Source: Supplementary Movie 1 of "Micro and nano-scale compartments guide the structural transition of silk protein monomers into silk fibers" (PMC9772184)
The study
The authors examine silk fibroin, the core protein of silk, at different stages between its secretion in the gland of Bombyx mori larvae and the spun fibre. They use light, atomic force and electron microscopy, infrared spectroscopy, X-ray scattering and mechanical tests.

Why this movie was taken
It belongs to the light-microscopy description of fibroin material from the gland. Glands were dissected from fifth-instar larvae, rinsed in water and placed on a glass slide. The paper calls micron-scale spherical fibroin assemblies microcompartments. Single grey-scale view by transmitted light, with no fluorescent marker; the methods give a Zeiss Axio Observer 7, 20x/0.5 objective and Ph2 filter. Movies were acquired with 10 ms exposure, given as 100 frames per second; whether this file plays at that rate is not stated. No clock or scale bar is visible. The exact gland region filmed and any treatment are not stated for this movie.

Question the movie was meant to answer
How are the micron-scale fibroin spheres organised, outside and inside, and does anything about them change during the recording?

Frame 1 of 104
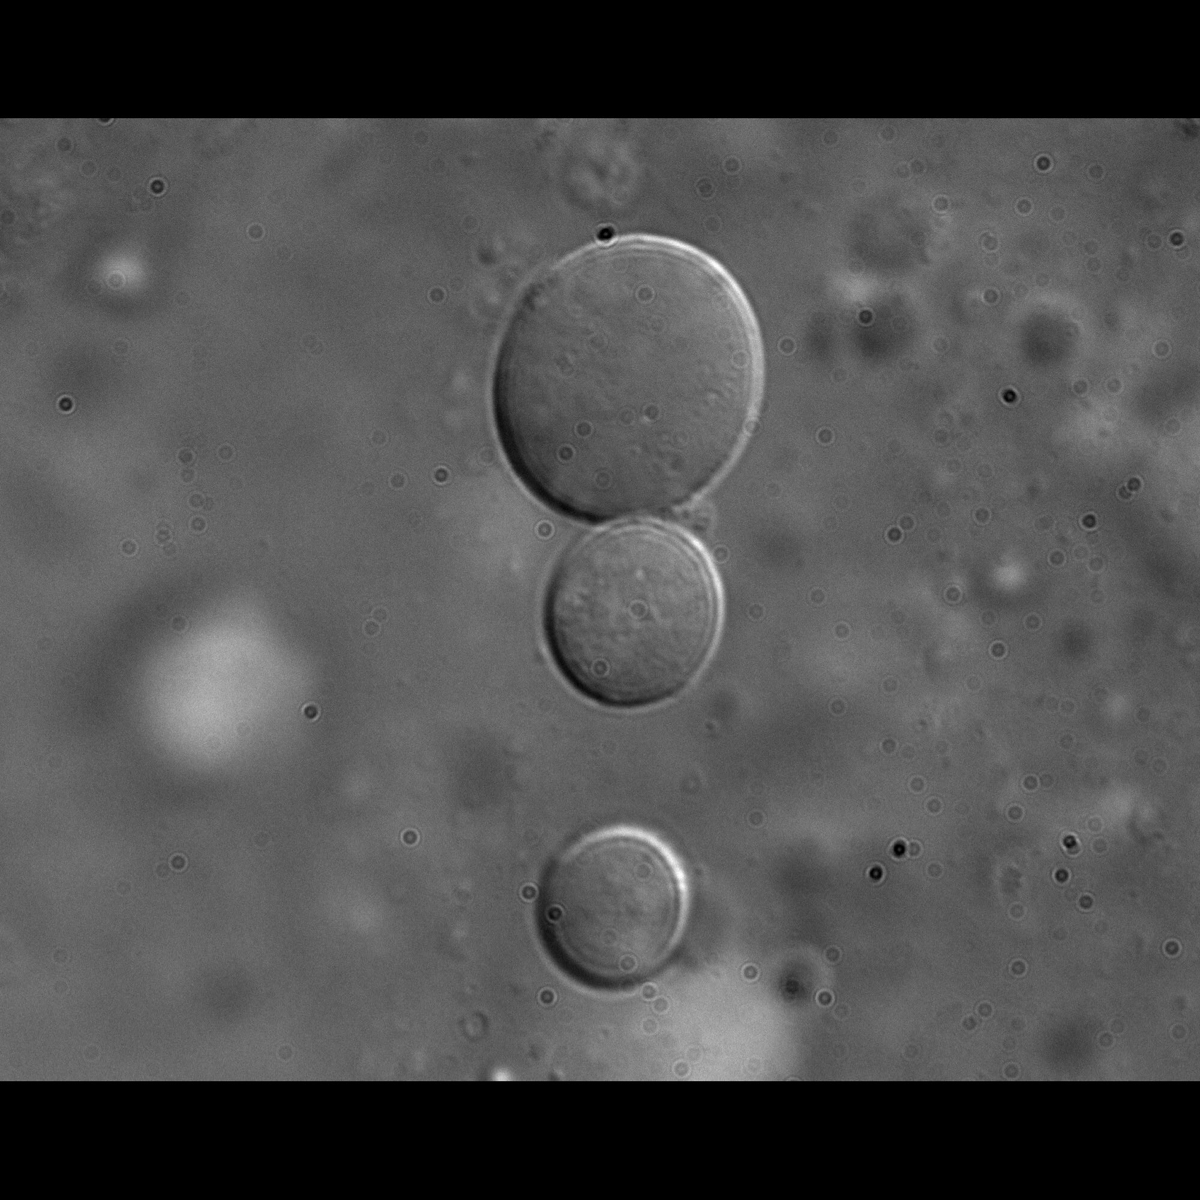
Silk gland epithelial cells of the silkworm secrete fibroin, a complex known from other work to contain heavy chains, light chains and P25, into the gland lumen. The posterior gland makes it, the middle gland stores it as a very concentrated, still soluble solution and adds sericin, and falling pH, changing ions and flow toward the spinneret then help convert it into β-sheet-rich fibre. Fibroin must therefore be packed densely without aggregating too early. The movie probes how that packing is organised in microcompartments released from a dissected gland, and whether they hold together.

Here three microcompartments, a touching pair in focus and a separate one slightly off focus, are intact and distinct from the surrounding fluid, with smooth, closed, rounded outlines that suggest interfacial tension or an elastic surface layer. In the pair each keeps its own boundary, so they have not fused, although one frame cannot say whether they will. Fine granular texture inside suggests non-uniform, probably protein-rich contents. In the largest, a short row of dark granules lies along the rim away from the contact, with a small rounded body just inside it, so some material may sit at the boundary. A line just inside the edge could mark a shell, but at a refractive boundary optics can produce the same line. The small ringed dots lie inside and outside alike, so they are probably dirt in the light path rather than fibroin inclusions.

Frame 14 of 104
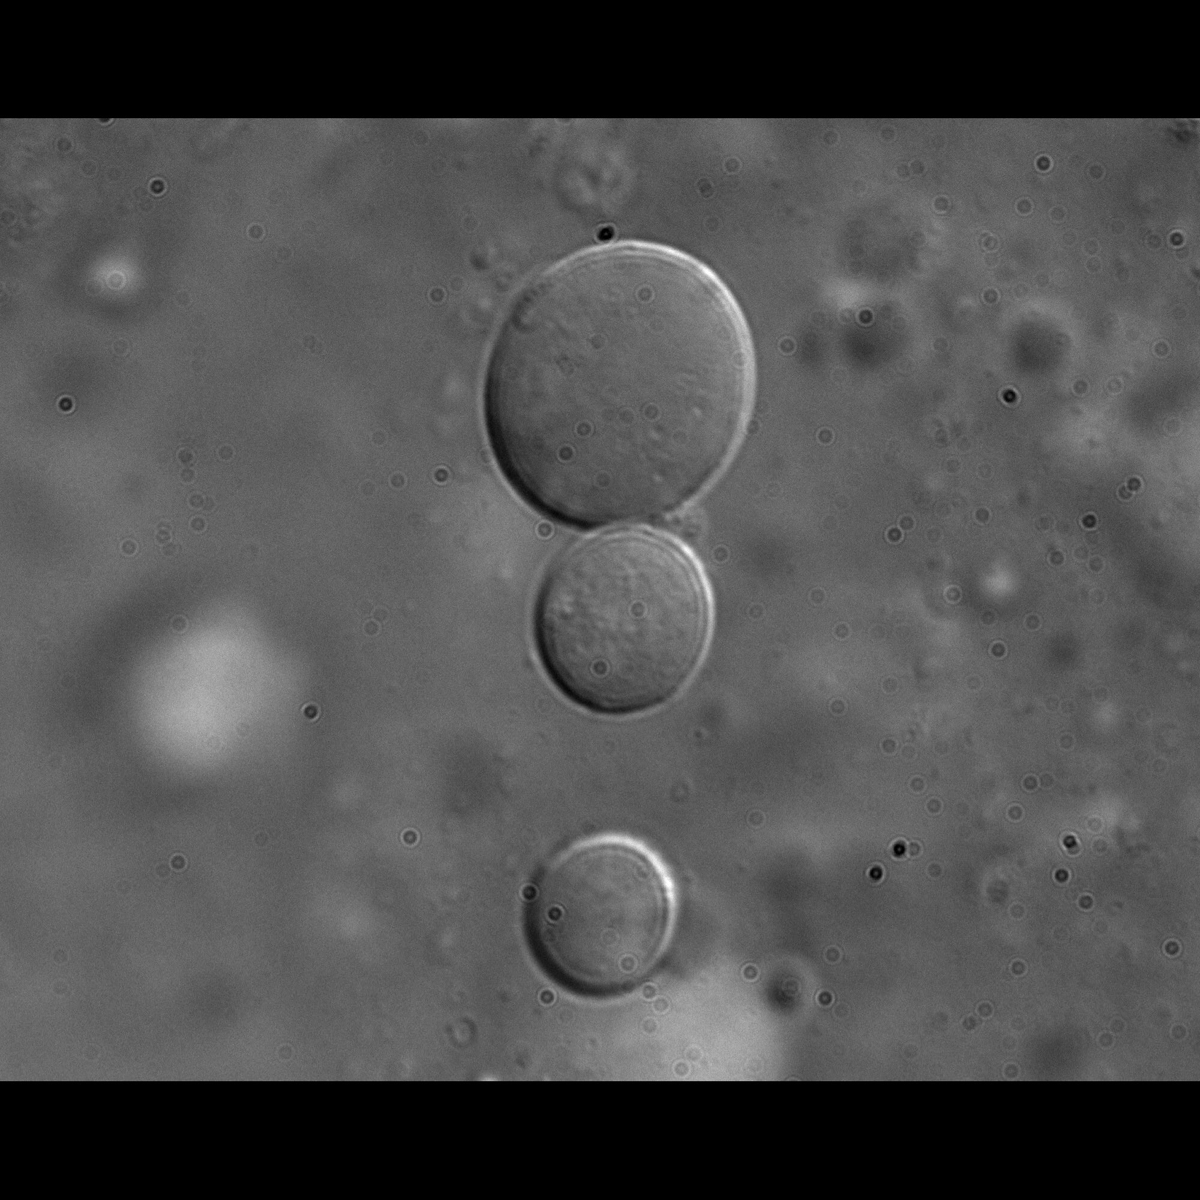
The microcompartments hold together while the fluid carries them: the touching pair, the separate smaller one and the out-of-focus material around them all shift slightly the same way, so this is probably bulk drift on the slide. None of the three measurably swells, shrinks or changes outline, and the touching pair keeps its boundary and its small cluster of debris at the contact, with no sign of fusion so far.

Inside, the contents are less static. In the smaller member of the pair, the fine granules rearrange relative to one another and to the rim, and the largest also shows a changed pattern of specks. Its small rounded body becomes more distinct and jiggles while staying just inside the rim, next to a row of granules that does not move relative to that rim. Thermal jostling of particles in a fluid interior would probably do this, with some material held at the boundary, which would argue against a solid, β-sheet-rich gel throughout; a slight change of focus could contribute. The ringed dots stay fixed as the microcompartments slide past them, supporting the earlier reading that they are dirt in the light path.

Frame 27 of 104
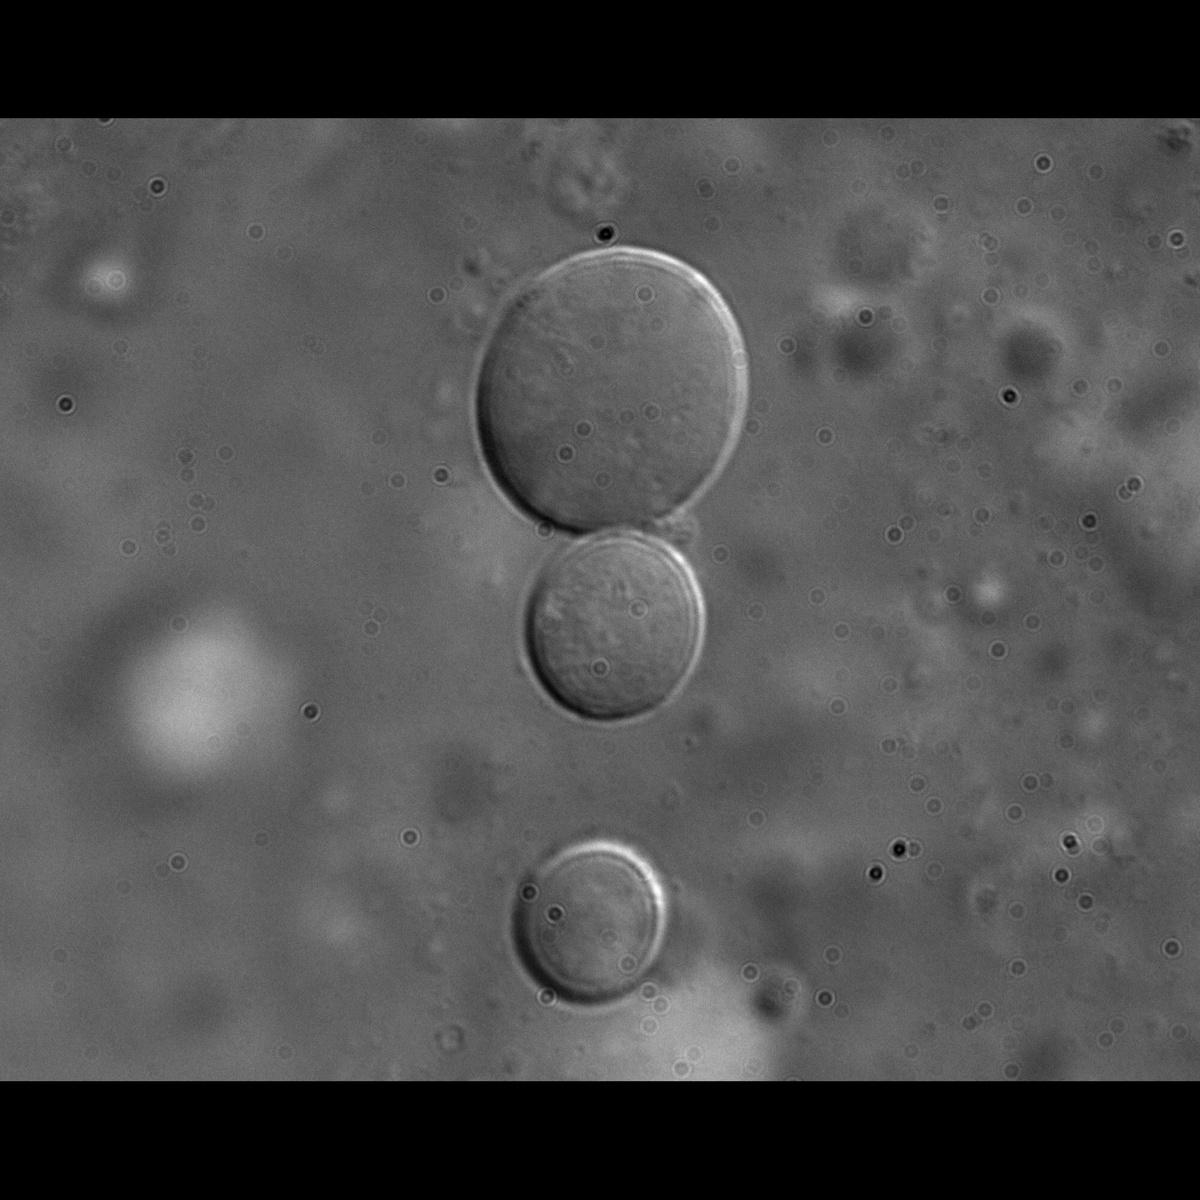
The granular contents of the microcompartments stay mobile inside boundaries that do not change. In the smaller member of the touching pair, fine granules shift position repeatedly without a common direction, while the rim stays equally sharp. That makes the earlier focus-change explanation less likely and favours thermal jostling in a fluid interior. In the largest, the small rounded body fades from view by about frame 25, probably by moving in depth, while the row of granules along the rim beside it stays sharp and in place. Mobility may therefore not be uniform: material inside wanders, whereas some granules seem held at the surface. A coarse spot now showing near the smaller one's rim, on the side away from the debris at the contact, is not evidence of this, because it includes another fixed dirt mark that the drifting rim has just uncovered. The separate microcompartment shows little texture, but it lies slightly off focus, so its contents cannot be compared.

All three drift on together with their sizes unchanged, and the contact persists without a widening neck or merging contents. Probably a surface layer or a viscous, protein-rich phase resists coalescence, though slow fusion could outlast this short recording.

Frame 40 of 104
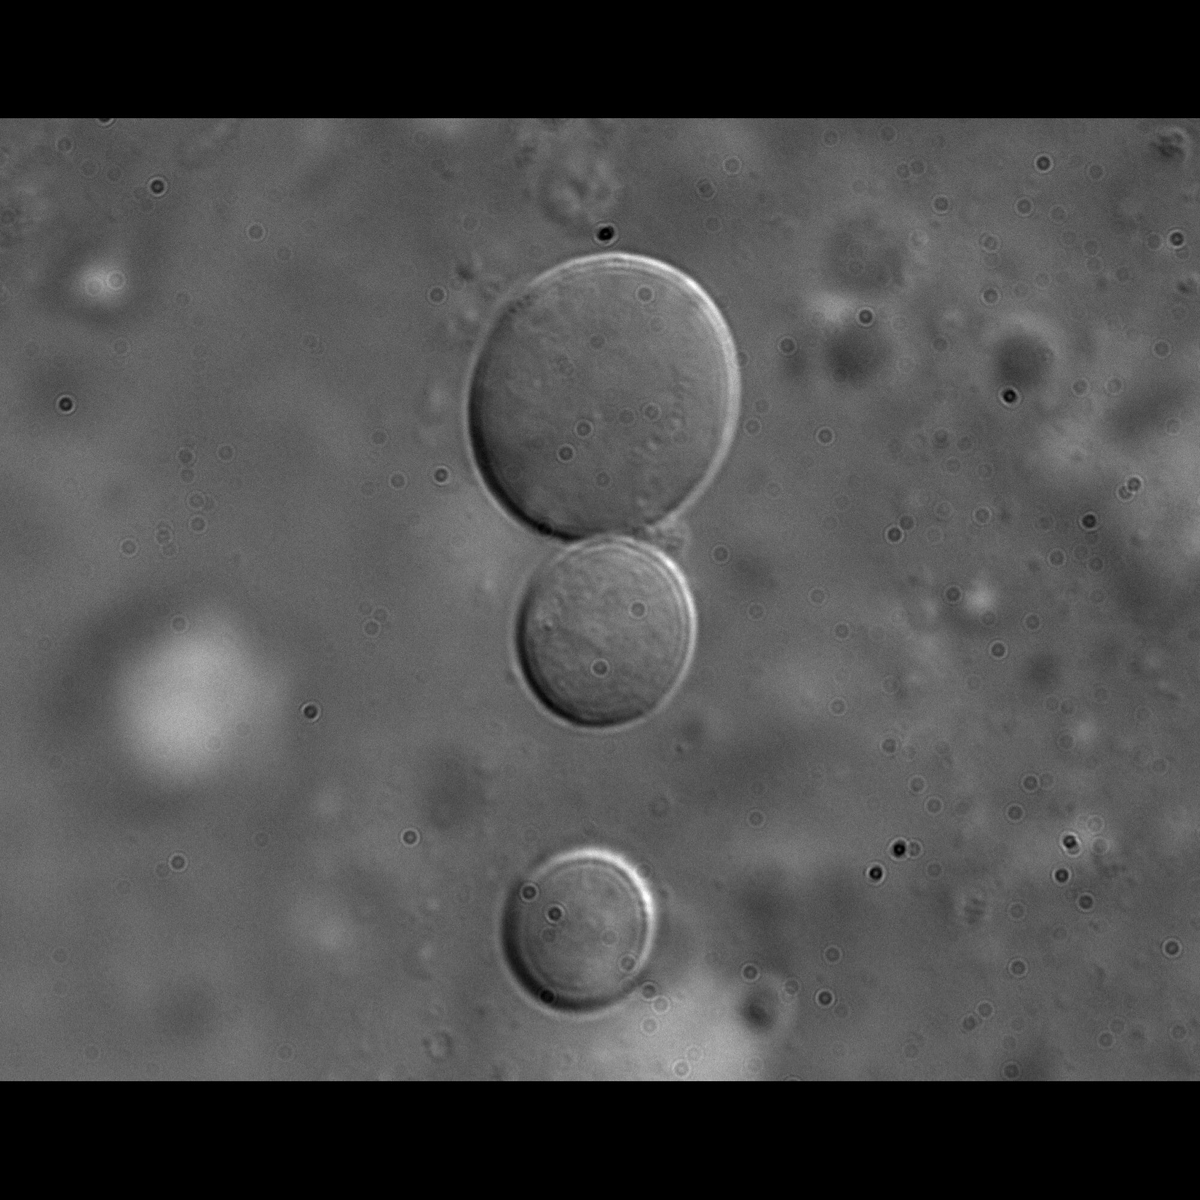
The granular contents of the microcompartments keep rearranging inside stable boundaries, and this now shows in the largest one too, where fine specks have come into view near the rim on the side of the contact debris. In its smaller neighbour, coarse granules shift about and then give way to a finer texture. The small speck left near that neighbour's rim, opposite the debris, is the fixed dirt mark, seen more plainly as granules over it move away and the rim slides past, so it tells us nothing about held material. In the largest, the row of granules on the rim still rides with the boundary, and the rounded body beside it stays out of view. Granules wandering in depth through a fluid interior would explain the changes, although a small tilt or focus shift cannot be excluded.

The three still drift together without changing size, and the touching pair keeps its boundary. Whatever resists fusion therefore does so while the contents remain mobile, which fits a surface layer better than a solid interior, though slow coalescence of a viscous phase remains possible.

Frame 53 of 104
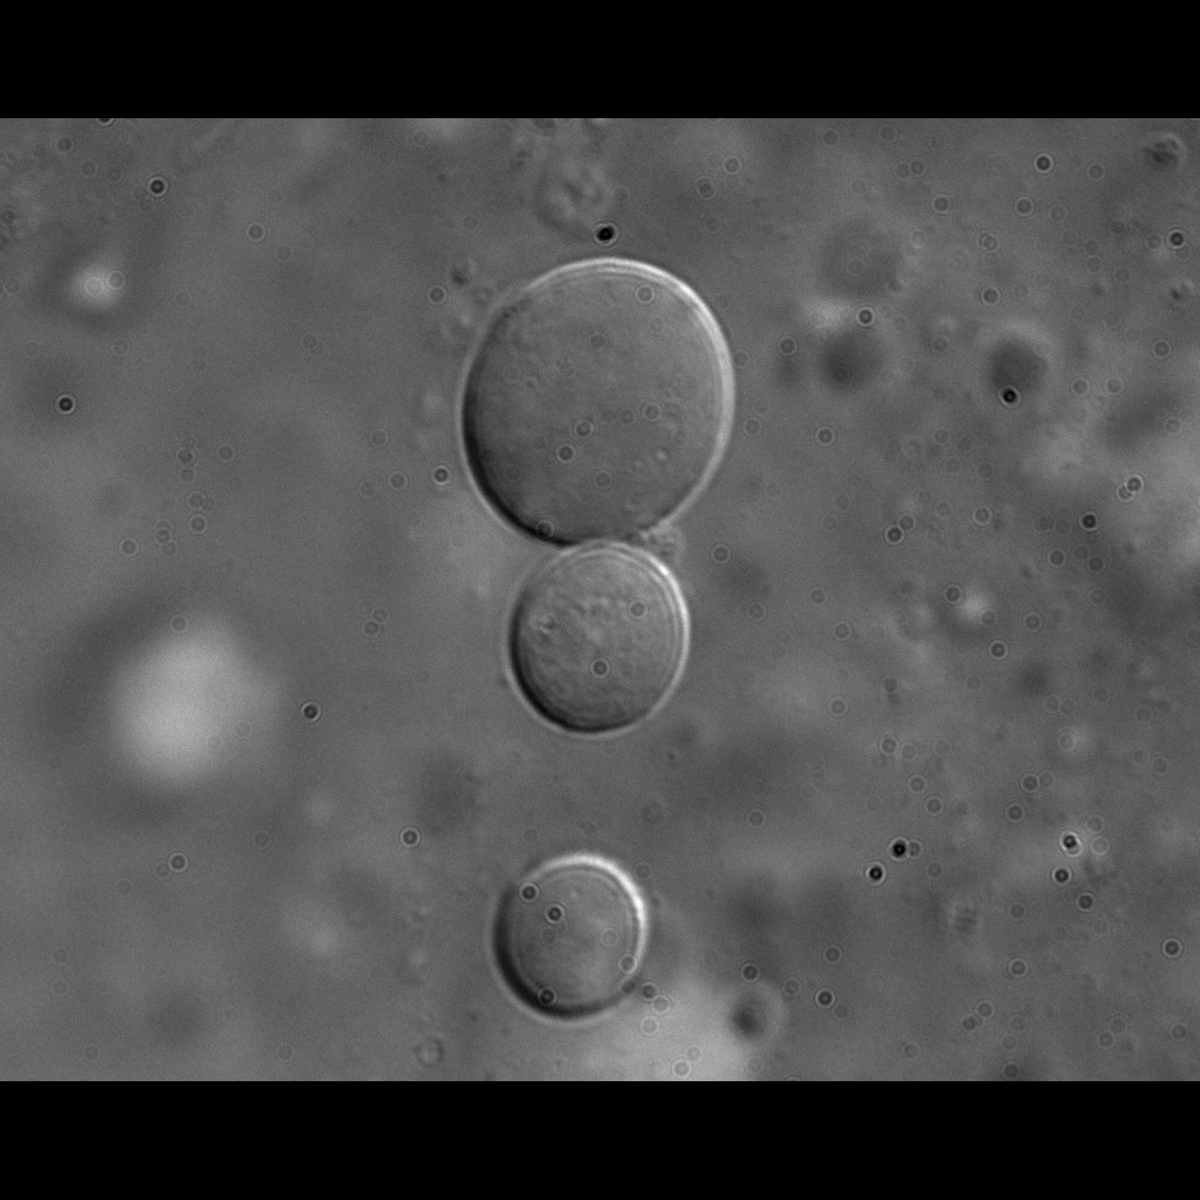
The microcompartments still combine mobile contents with a stable boundary. In the smaller member of the touching pair, the texture coarsens, with granules appearing and regrouping across the middle while the rim stays equally sharp. In the largest, most of the specks seen earlier on the contact-debris side fade, leaving one distinct speck. Such local exchange, without a shared direction, fits particles jostling in and out of the focal plane better than steady internal flow.

The small spot near the smaller one's rim, opposite the debris, keeps its place only relative to the camera, while the compartment moves on beneath it. It is dirt in the light path and gives no sign of tethered material. The row of granules on the largest one's rim does travel with the boundary, so attachment there remains plausible.

Common drift continues, with no measurable swelling, shrinkage or fusion. Contents fluid enough to rearrange have therefore not been exchanged visibly across the contact, which is consistent with a surface barrier, probably of protein, although the movie cannot identify its composition.

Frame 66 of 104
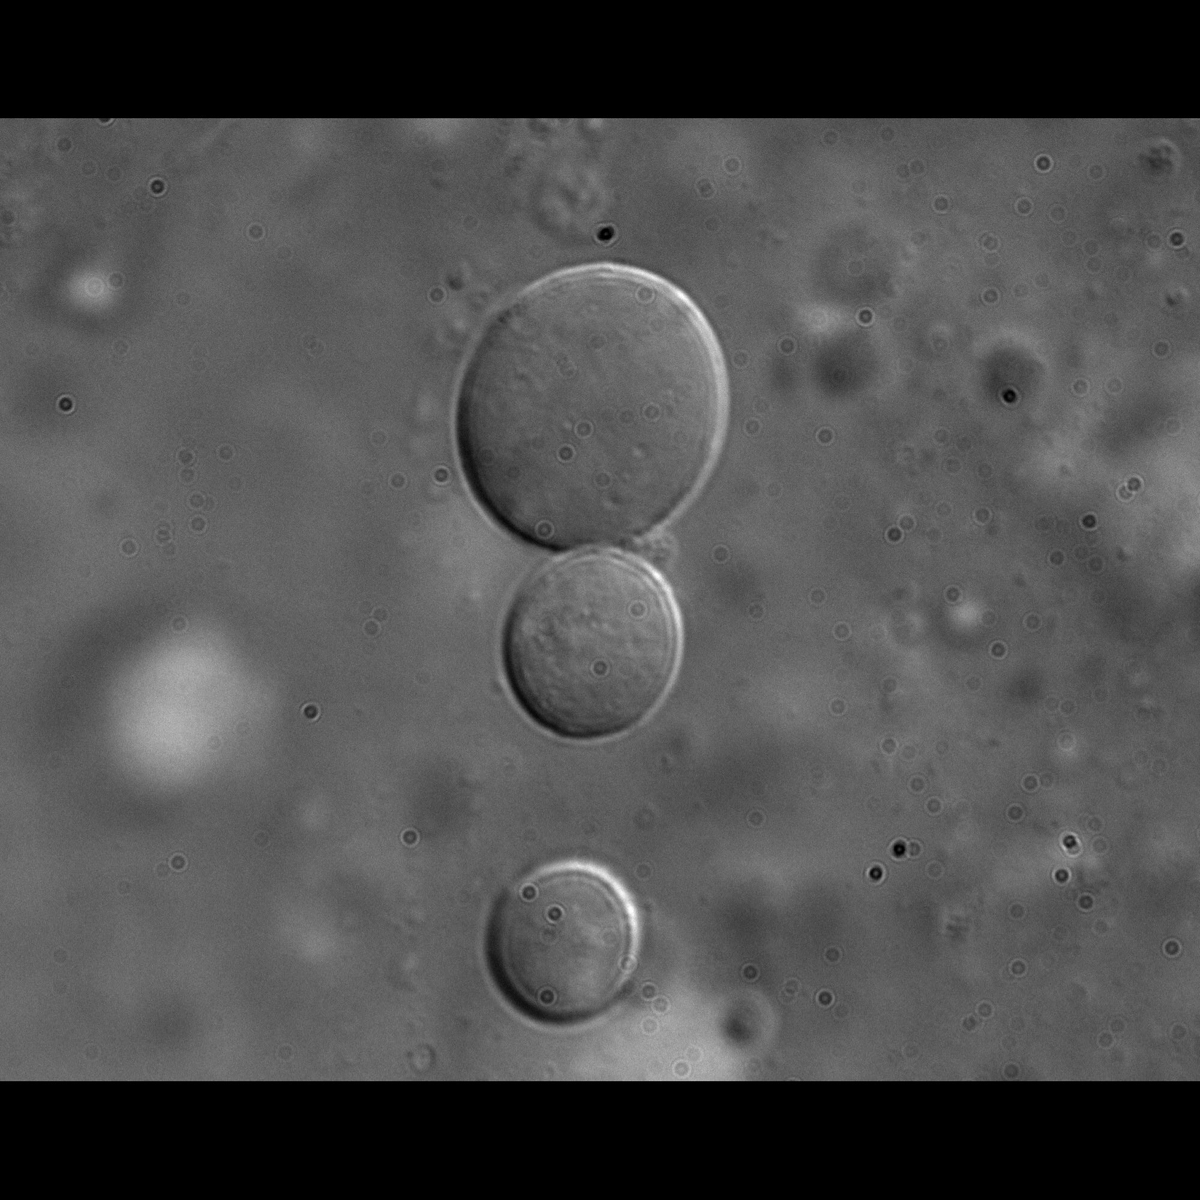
The microcompartments keep their contents moving while their boundaries hold, and the speed of that motion now tells us something about the interior. In the smaller member of the touching pair, granules regroup within a few frames and become more evenly spread, and those in the largest rearrange at least as fast. If the file keeps the acquisition rate, that is within hundredths of a second. Native silkworm feedstock has been measured at roughly 1,900 Pa·s under slow shear (PMC5133813), in which I estimate that even half-micron particles would need hours to jostle a visible distance. Unless something else drives them, the fluid around these granules must be far thinner than stored fibroin. That weakens my earlier idea that a viscous phase blocks fusion and favours a surface layer.

The pair and its contact debris drift together without measurable swelling or fusion. The line inside the rim lies deeper in the less well-focused separate microcompartment, so it is probably at least partly optical and cannot measure a shell.

